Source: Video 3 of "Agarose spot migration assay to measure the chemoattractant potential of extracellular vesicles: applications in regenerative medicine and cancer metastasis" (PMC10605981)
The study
The authors adapt an agarose spot assay to test whether extracellular vesicles (EVs) held in a small agarose spot affect the migration of nearby cells. They use EVs from mesenchymal stromal cells and from prostate cancer lines.

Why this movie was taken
It is the higher EV dose in a set of three, alongside a PBS spot and a half-dose spot. Human umbilical vein endothelial cells (HUVEC) were seeded in complete EGM-2 medium on a fibronectin-coated well carrying 5 µL spots. This spot contains EVs from 80,000 immortalized Wharton's jelly stromal cells. The greyscale view has no fluorescent marker for cells or EVs. It is one 7 × 7 tile mosaic (×20 objective) at part of the spot's border; the cell-poor right side at the start is presumably the spot (our inference). Images were taken every 30 min for 12 h at 37 °C; no clock or scale bar is visible in the frames checked, and file frames do not map simply onto time points.

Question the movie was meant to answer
How do HUVEC near the border and farther away move over time, and is there any preferred direction relative to the spot?

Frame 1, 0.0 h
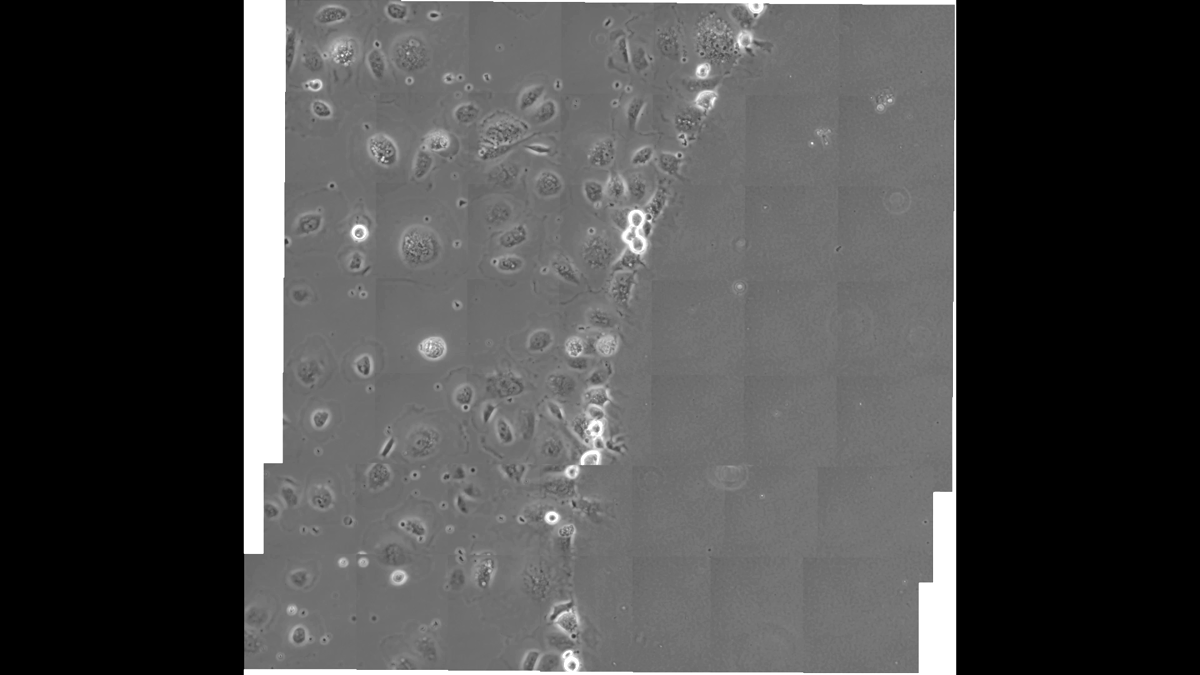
Human umbilical vein endothelial cells are spread at low density on fibronectin, beside what is presumably the EV-loaded agarose spot, the nearly cell-free side. Endothelial cells generally crawl by pushing out actin-driven lamellipodia, gripping fibronectin through integrins and pulling the rear forward. The growth factors in complete EGM-2 should keep them motile even without a gradient. The experiment asks whether cargo from stromal-cell EVs, if it leaks from the gel, biases that crawling toward the spot or draws cells beneath it.

Most cells are already attached: in the close-up, broad, thin lamellae surround a thicker, granular cell body holding the nucleus. Many are roughly round and fried-egg shaped, with no obvious front, so they have spread without clearly polarizing. A few are compact and phase-bright, meaning thick and weakly spread; they could be still attaching, dividing or dying. Away from the border the cells are mostly isolated, with no closed monolayer to hold them in place.

Along the border, cells are crowded into a narrow band, several of them rounded, and almost none lie beyond it. That crowding could reflect early attraction, but cells settling or stalling against the gel edge would look the same. Only their later paths can reveal a directional bias.

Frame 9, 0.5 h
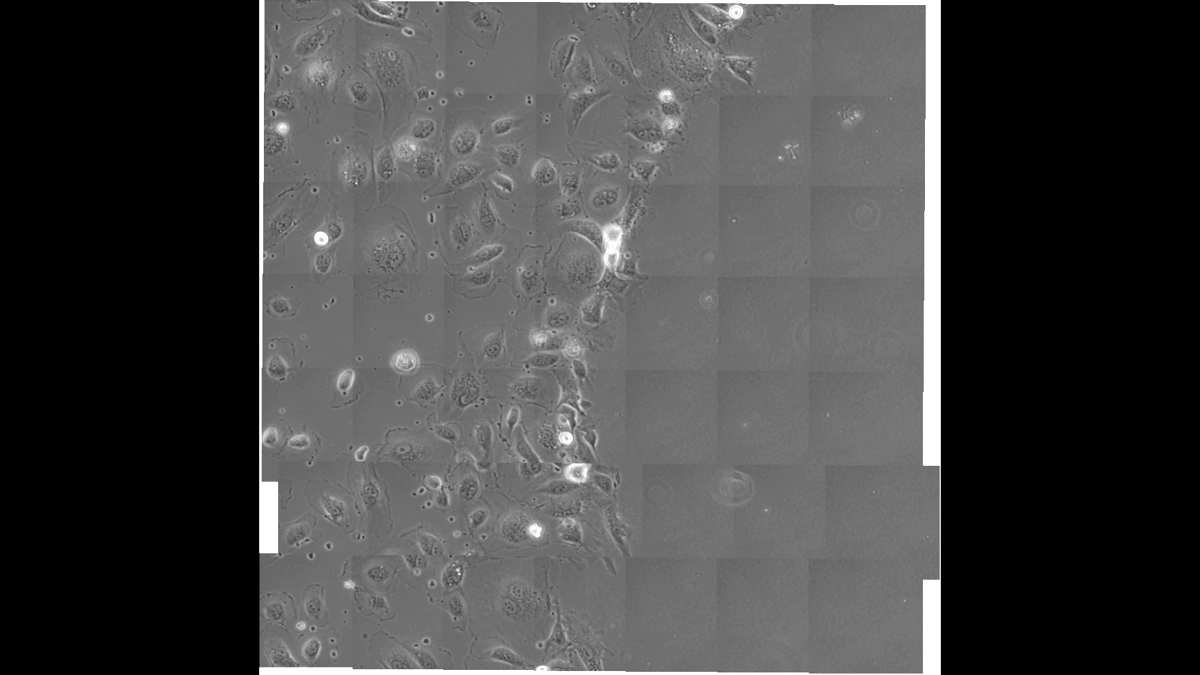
The endothelial cells are starting to polarize, with little net travel yet. Several that looked round now have lopsided fronts: in the close-up, the large flat cell carries a broad arc of lamella on one side, and a neighbour has stretched into an elongated shape. Probably Rac-driven actin growth is concentrating at one edge while new integrin contacts grip the fibronectin. Sharper focus exaggerates this, so some of the earlier "fried-egg" roundness was probably thin edges hidden by blur.

Measured against debris on the spot, which shifted with the mosaic, most cell bodies have barely moved, and a phase-bright rounded cell stays put. A few isolated cells sit slightly nearer the border, but lamellae point in various directions, as expected for random crawling.

At the border, cells look flatter and more drawn out, and some extend thin processes a short way past the old edge. This suggests the edge is not an absolute barrier, but wetting of free surface would look the same as attraction by EV cargo.

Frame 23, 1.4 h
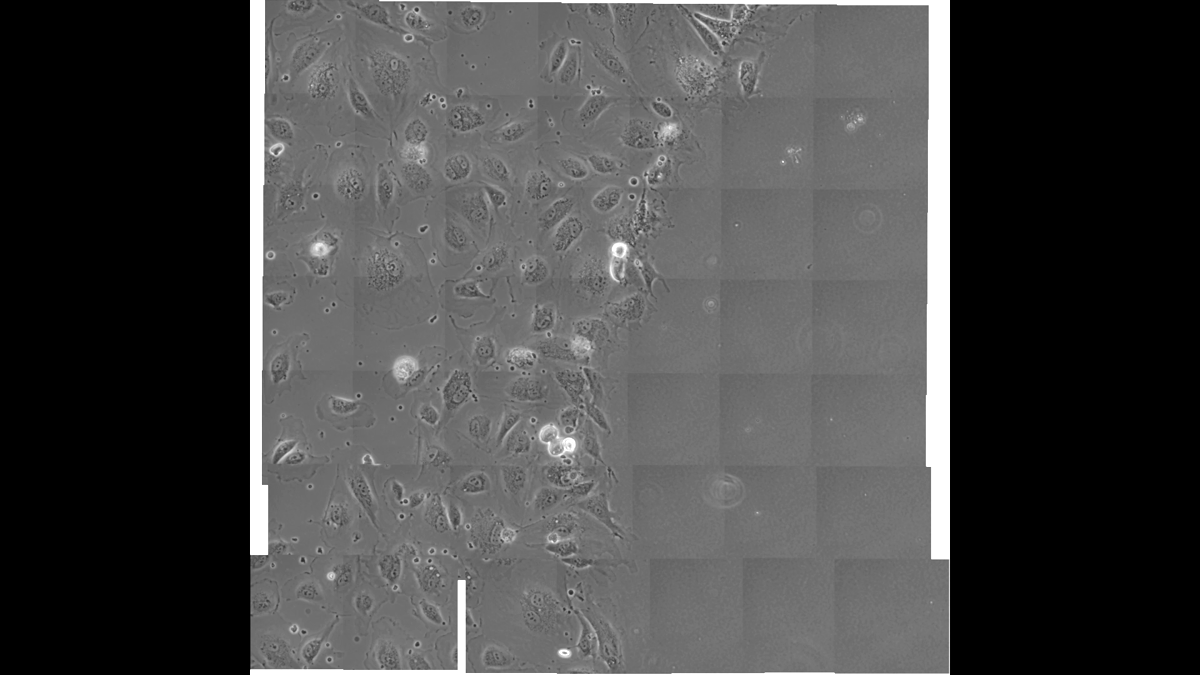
The endothelial cells are finishing attachment and beginning to crawl. Several compact, phase-bright cells have flattened and put out lamellae, so late attachment or re-spreading after division now explains them better than death. One oval cell in the close-up spread a broad skirt, then stretched sideways as its body shifted roughly parallel to the border. Its lamella faces along the border, a sign of local polarization rather than steering toward the EVs.

The large phase-bright cell farther from the border remains rounded and in place. A flatter neighbour has drawn close to it by moving away from the spot, perhaps partly slipping underneath.

Border cells have spread into thin, pointed shapes, and some edges reach slightly farther onto the presumed spot. Most of the gain looks like spreading rather than cell-body travel, as expected when cells meet free surface on one side. Three bright round bodies now cluster in the band where two bright cells stood earlier, so a division is possible, but detachment or regrouping is equally plausible.

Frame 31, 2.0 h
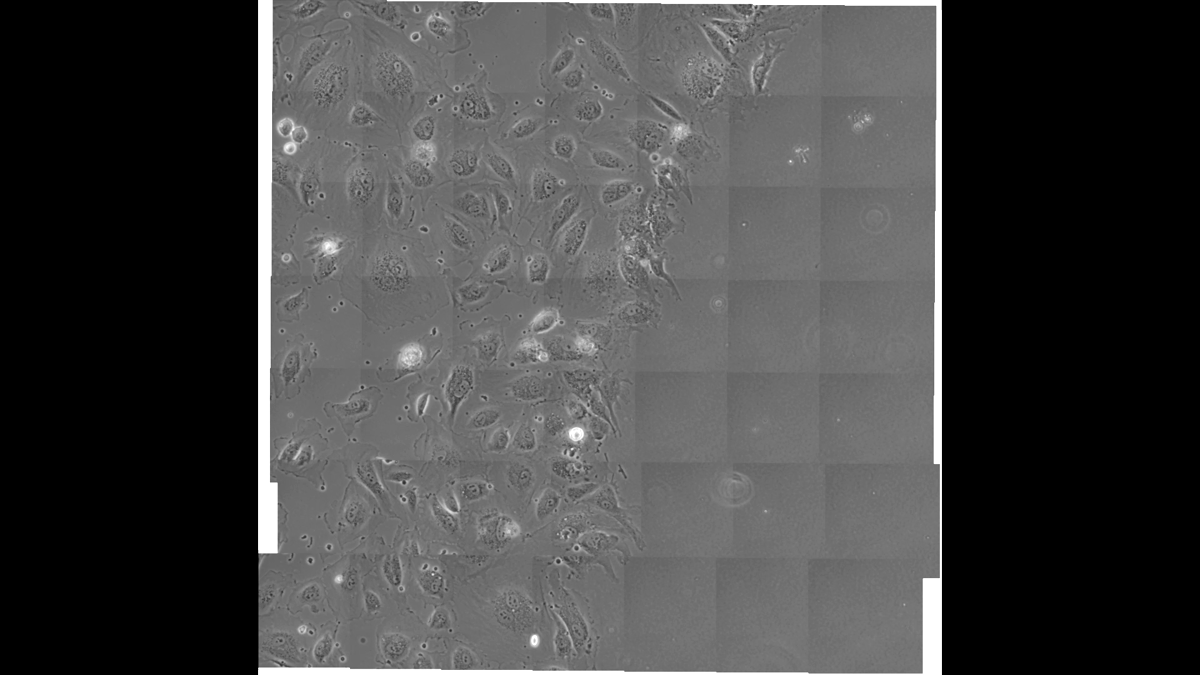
The endothelial cells are cycling between round and flat shapes while crawling remains slow. At the border, the two bright rounded cells have been replaced by flat, textured ones in nearly the same place, so they probably gripped the fibronectin again. The bright trio farther along the band has dropped to one, probably because two flattened among their neighbours, though detachment would look similar.

Far from the border, two similar-sized rounded bodies now sit side by side where one spread cell had been. That fits a mitotic cell that released its adhesions and split, and EGM-2 mitogens would support this, but drifting cells are not excluded. Some apparent migration may therefore be spreading and division.

Allowing for the mosaic shift, border cells gain only a little ground: one spiky process is thicker and slightly longer toward the spot, while another cell stretches along the edge. Cells farther back reshape in varied directions, and one close pair is separating, so no collective bias toward the EVs shows yet.

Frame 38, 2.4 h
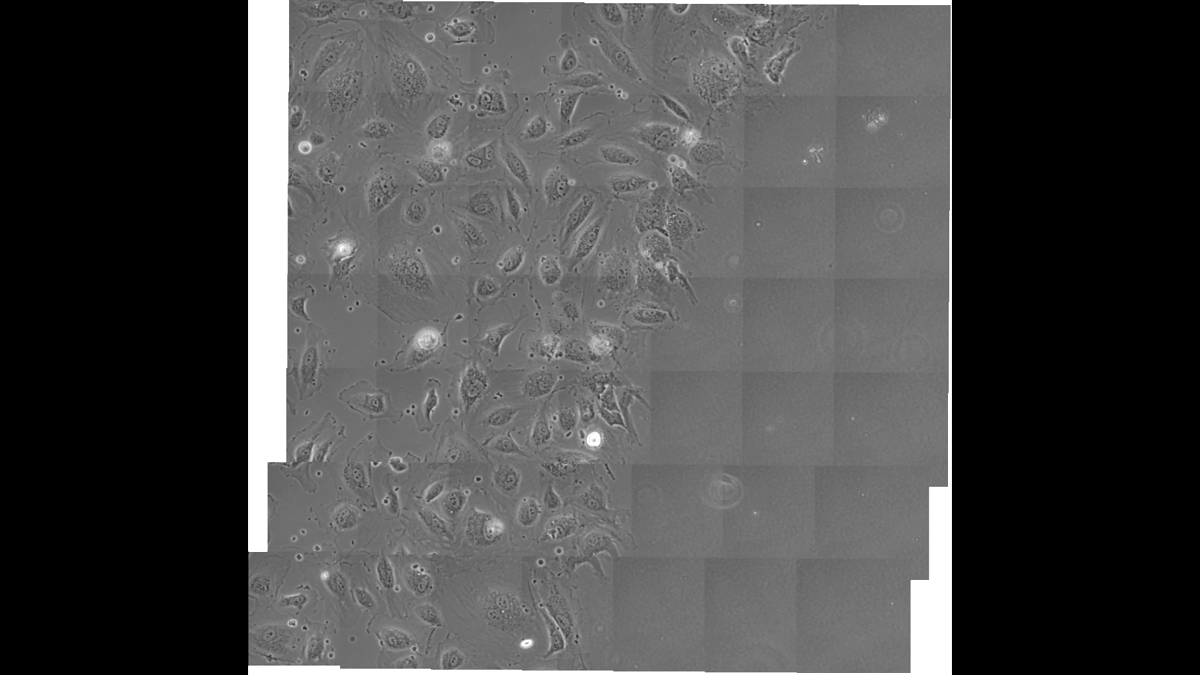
The endothelial cells are remodelling their adhesions, with much change of shape and little collective progress. Far from the border, the two rounded bodies have flattened into small neighbouring cells, while a third, smaller bright body beside them stays round. This strengthens the case for division, since daughter cells typically re-spread as integrin adhesions reform.

In the close-up, the large phase-bright body now appears to sit on or overlap a separate, spread cell, whose granular body shows alongside. The upper cell probably cannot grip the occupied fibronectin. Other cells draw in: one has become angular, with concave sides and pointed arms, as when actomyosin tension pulls the membrane between remaining adhesions, and a spindle-shaped cell has rounded up.

At the border, ragged clustered cells have spread into broader, distinct bodies. Lower down, one long process has shortened into claw-like points. After allowing for uneven tile shifts, the front barely advances, so there is still no clear bias toward the EV spot.

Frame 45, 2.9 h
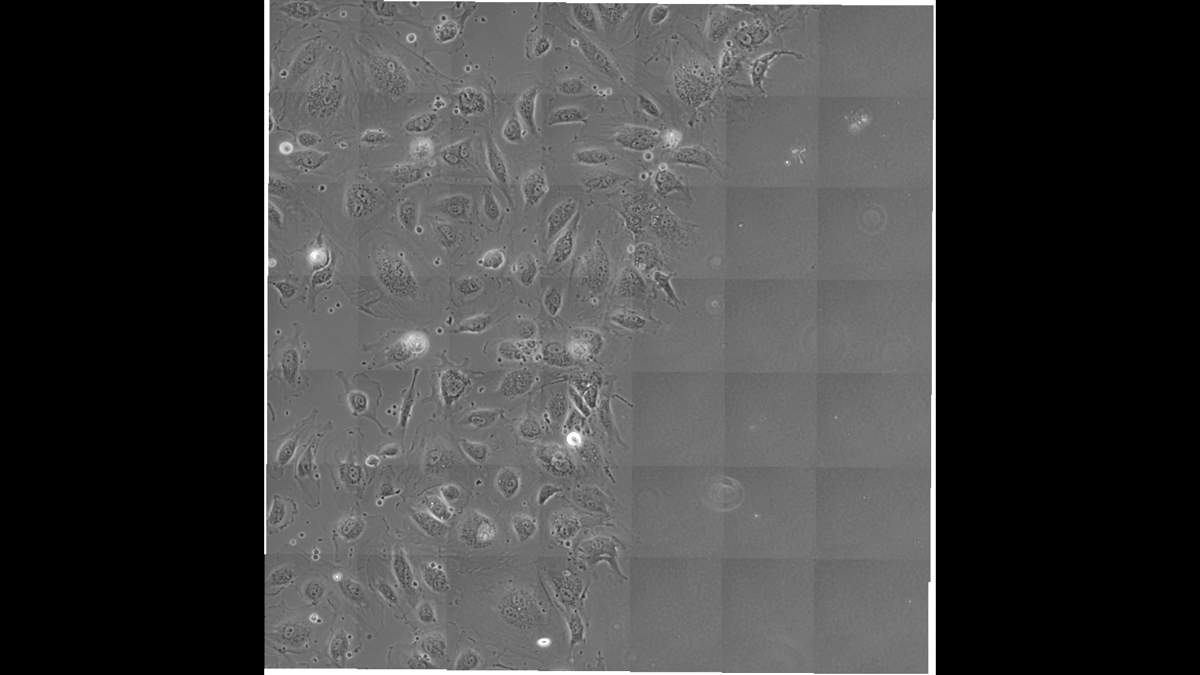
The endothelial cells are converting shape changes into local crawling, but still in mixed directions. In the close-up, a broad flat cell has drawn its body together and now has a lamella on one side and a long, thin tail on the other. This fits lingering rear adhesions while contraction pulls the body forward. A small neighbour has stretched into a narrow spindle roughly parallel to the border, and the angular cell has lost its pointed arms, becoming a smooth oval and shifting sideways. Probably its old contacts released.

The large phase-bright cell has slid slightly toward one end of its spread partner without flattening, consistent with sitting on top. Nearer the border, one oval cell has rounded up, either before division or by simple retraction.

Allowing for the uneven tile shifts, one border cell sends a longer, thin process onto the presumed spot and another elongates that way, while the lower claw-shaped cell hardly advances. This is patchy probing of free surface, not yet evidence of attraction to EVs.

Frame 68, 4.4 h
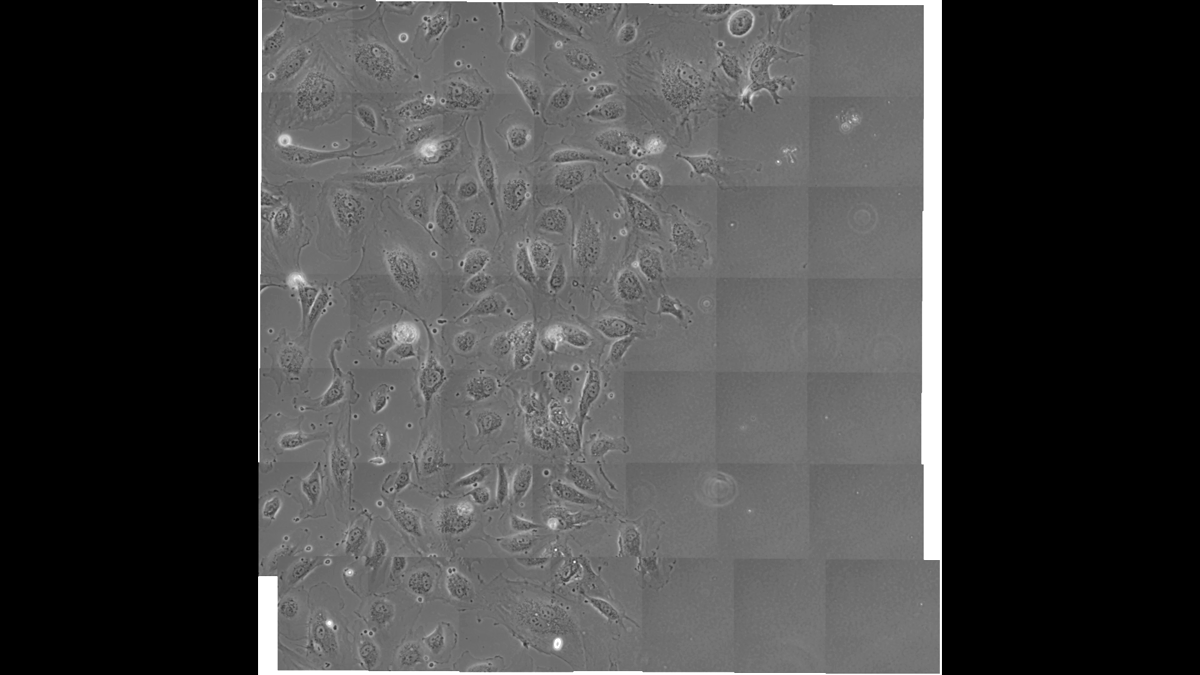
The endothelial cells are now really travelling, and the clearest net gains are at the border. Measured against debris on the presumed spot, several cell bodies have advanced by roughly half a cell length or more behind broad, fan-shaped lamellae, including the formerly claw-shaped lower cell (a mosaic seam cuts through it, so it should be counted once). Adhesions at the front are probably now stable enough to pull the bodies along. Contact inhibition behind and free surface ahead could push cells outward, but at the study's PBS spot cells crowded along the edge stayed outside it, and in another agarose-spot assay PC-3 cells did not enter spots lacking chemoattractant (PMC5430824). Free space alone is therefore a weak explanation; EV cargo or a looser gel edge could each let cells in.

Farther back, directions stay mixed: one cell stretched parallel to the border while shifting away from the spot, and the tailed cell keeps turning.

A bright touching pair appeared among the spread cells and was replaced within about half an hour by flat, elongated cells, which fits division and rapid re-spreading. The rounded oval cell noted earlier flattened again without visibly splitting, favouring temporary retraction.

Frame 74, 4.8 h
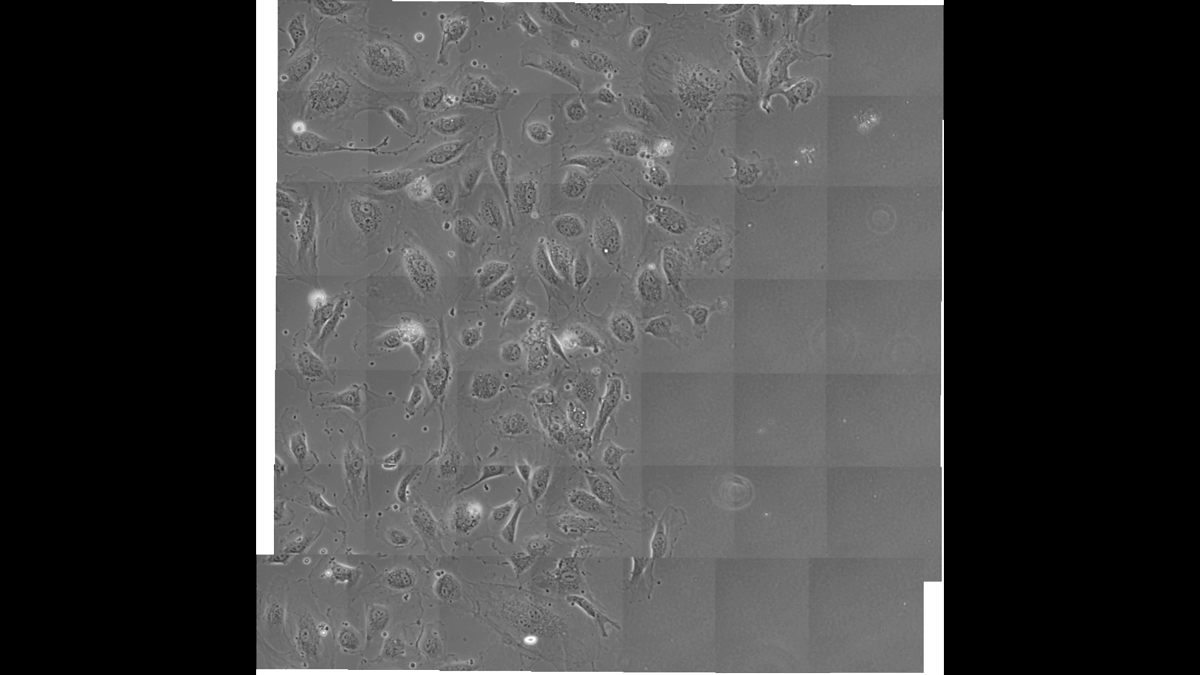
The endothelial cells are extending their territory unevenly, through both crawling and probable division. On the presumed spot, the upper leading cell has turned its tapered shape into a broad lamella and moved its body about half a cell length outward, relative to debris there. A spindle cell at mid-border has probably also advanced behind a new fan. Yet a neighbour lower down has withdrawn its lamella into spiky points and slipped back, and the lowest leader has narrowed along the border with only a small gain. Adhesion at the front is therefore reversible.

Near the upper edge, the bright rounded cell has been replaced by two flatter cells side by side, which fits mitosis followed by re-spreading. Division may thus supply some of the cells at the front.

Farther back, one cell has dropped its long curved tail and stretched toward the spot, while another has pulled its body away from it, leaving a thin process behind. Bare space did not draw cells past the PBS spot's edge, so these border gains probably need something more, whether EV cargo or an easier route beneath this gel.

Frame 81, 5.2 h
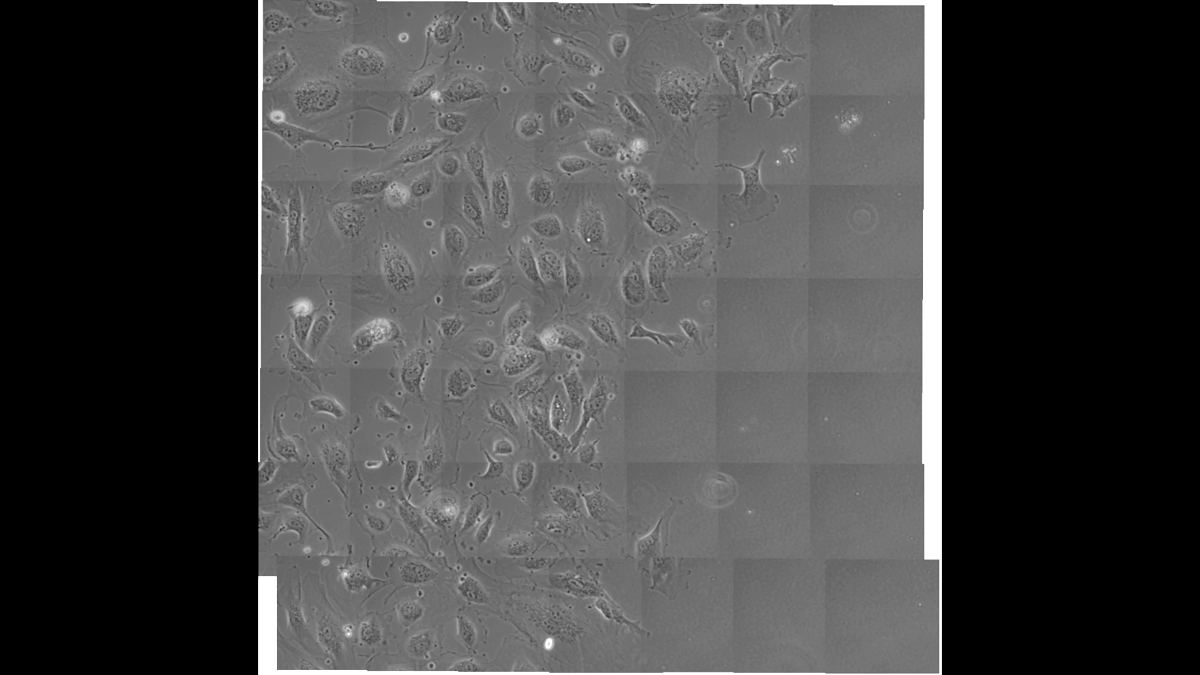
The endothelial cells are now letting go at their rears more than extending new fronts, the contractile half of the crawling cycle. In the close-up, the long bipolar cell has pulled in both thin processes almost in place, and a winged, triangular cell has condensed into a small oval slightly farther from the spot. Behind it, other long tails have also shortened. RhoA-driven myosin contraction and adhesion disassembly probably cause this.

The large phase-bright cell has slid away from the spot and now overlaps its oval neighbour, still without a flat skirt.

At the border, the upper leader has moved outward by roughly half a cell length relative to debris, yet its lamella now faces along the edge, with two drawn-out arms trailing behind. A mid-border fan has collapsed into a narrow, forked shape, although that cell and its neighbour gained slightly. The lowest leaders also edged outward. Border cells therefore keep a modest outward bias, but their turning favours exploration of free surface over steady steering toward EVs.

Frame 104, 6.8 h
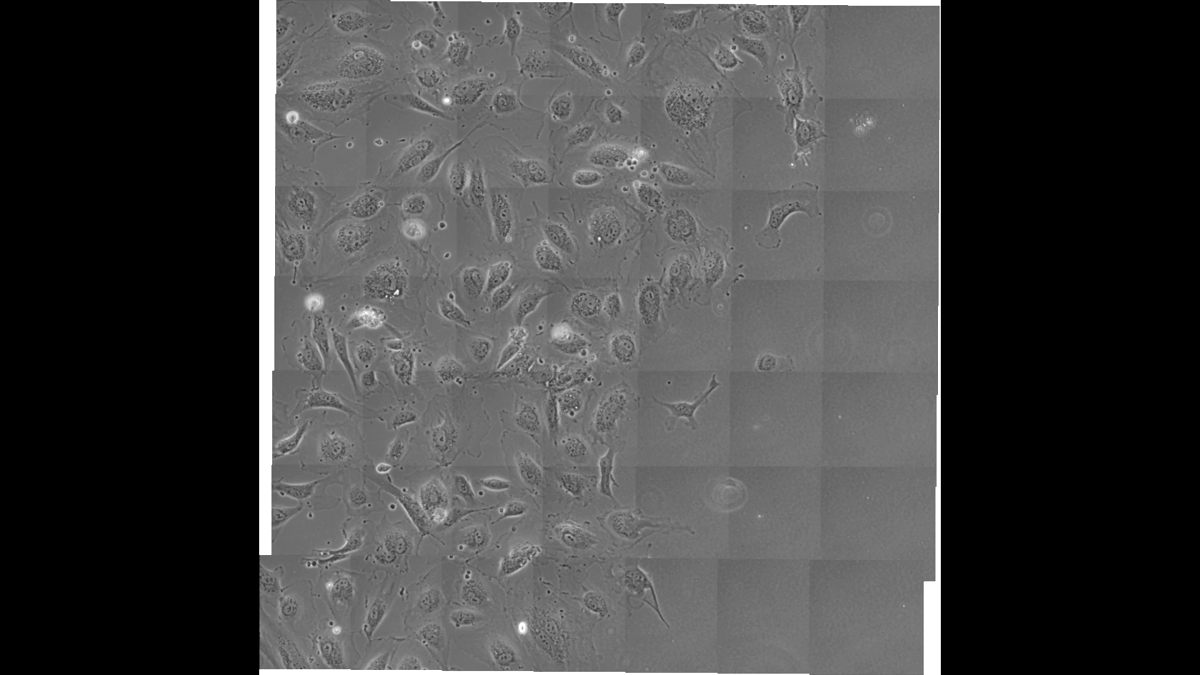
Single cells are now breaking away from the border, while neighbours mostly redirect along it. In the close-up, the smaller of the two mid-border cells first drew out along the edge, then crawled onto the presumed spot behind an outward lamella. Relative to debris, it gained at least one cell length, the clearest advance so far, and is now compact and isolated. Its forked companion contracted, re-extended and shifted mainly along the border. Their tails met or nearly met before parting, with the main lamellae facing away from each other, consistent with contact inhibition of locomotion rather than shared steering by EVs.

The upper leader edged outward while turning again. One cell of the group above it slid along the border to scattered debris, and the lowest leader narrowed into a pointed shape without clear net gain.

Farther back, a smooth, rounded cell beside the large phase-bright one gave way to two small cells, probably a division. Another cell drew in while the beaded outer part of its long process stayed behind and then broke up, so retraction probably tore membrane off. Individual steering argues against a tightly followed gradient, but not against an EV effect on entry itself.

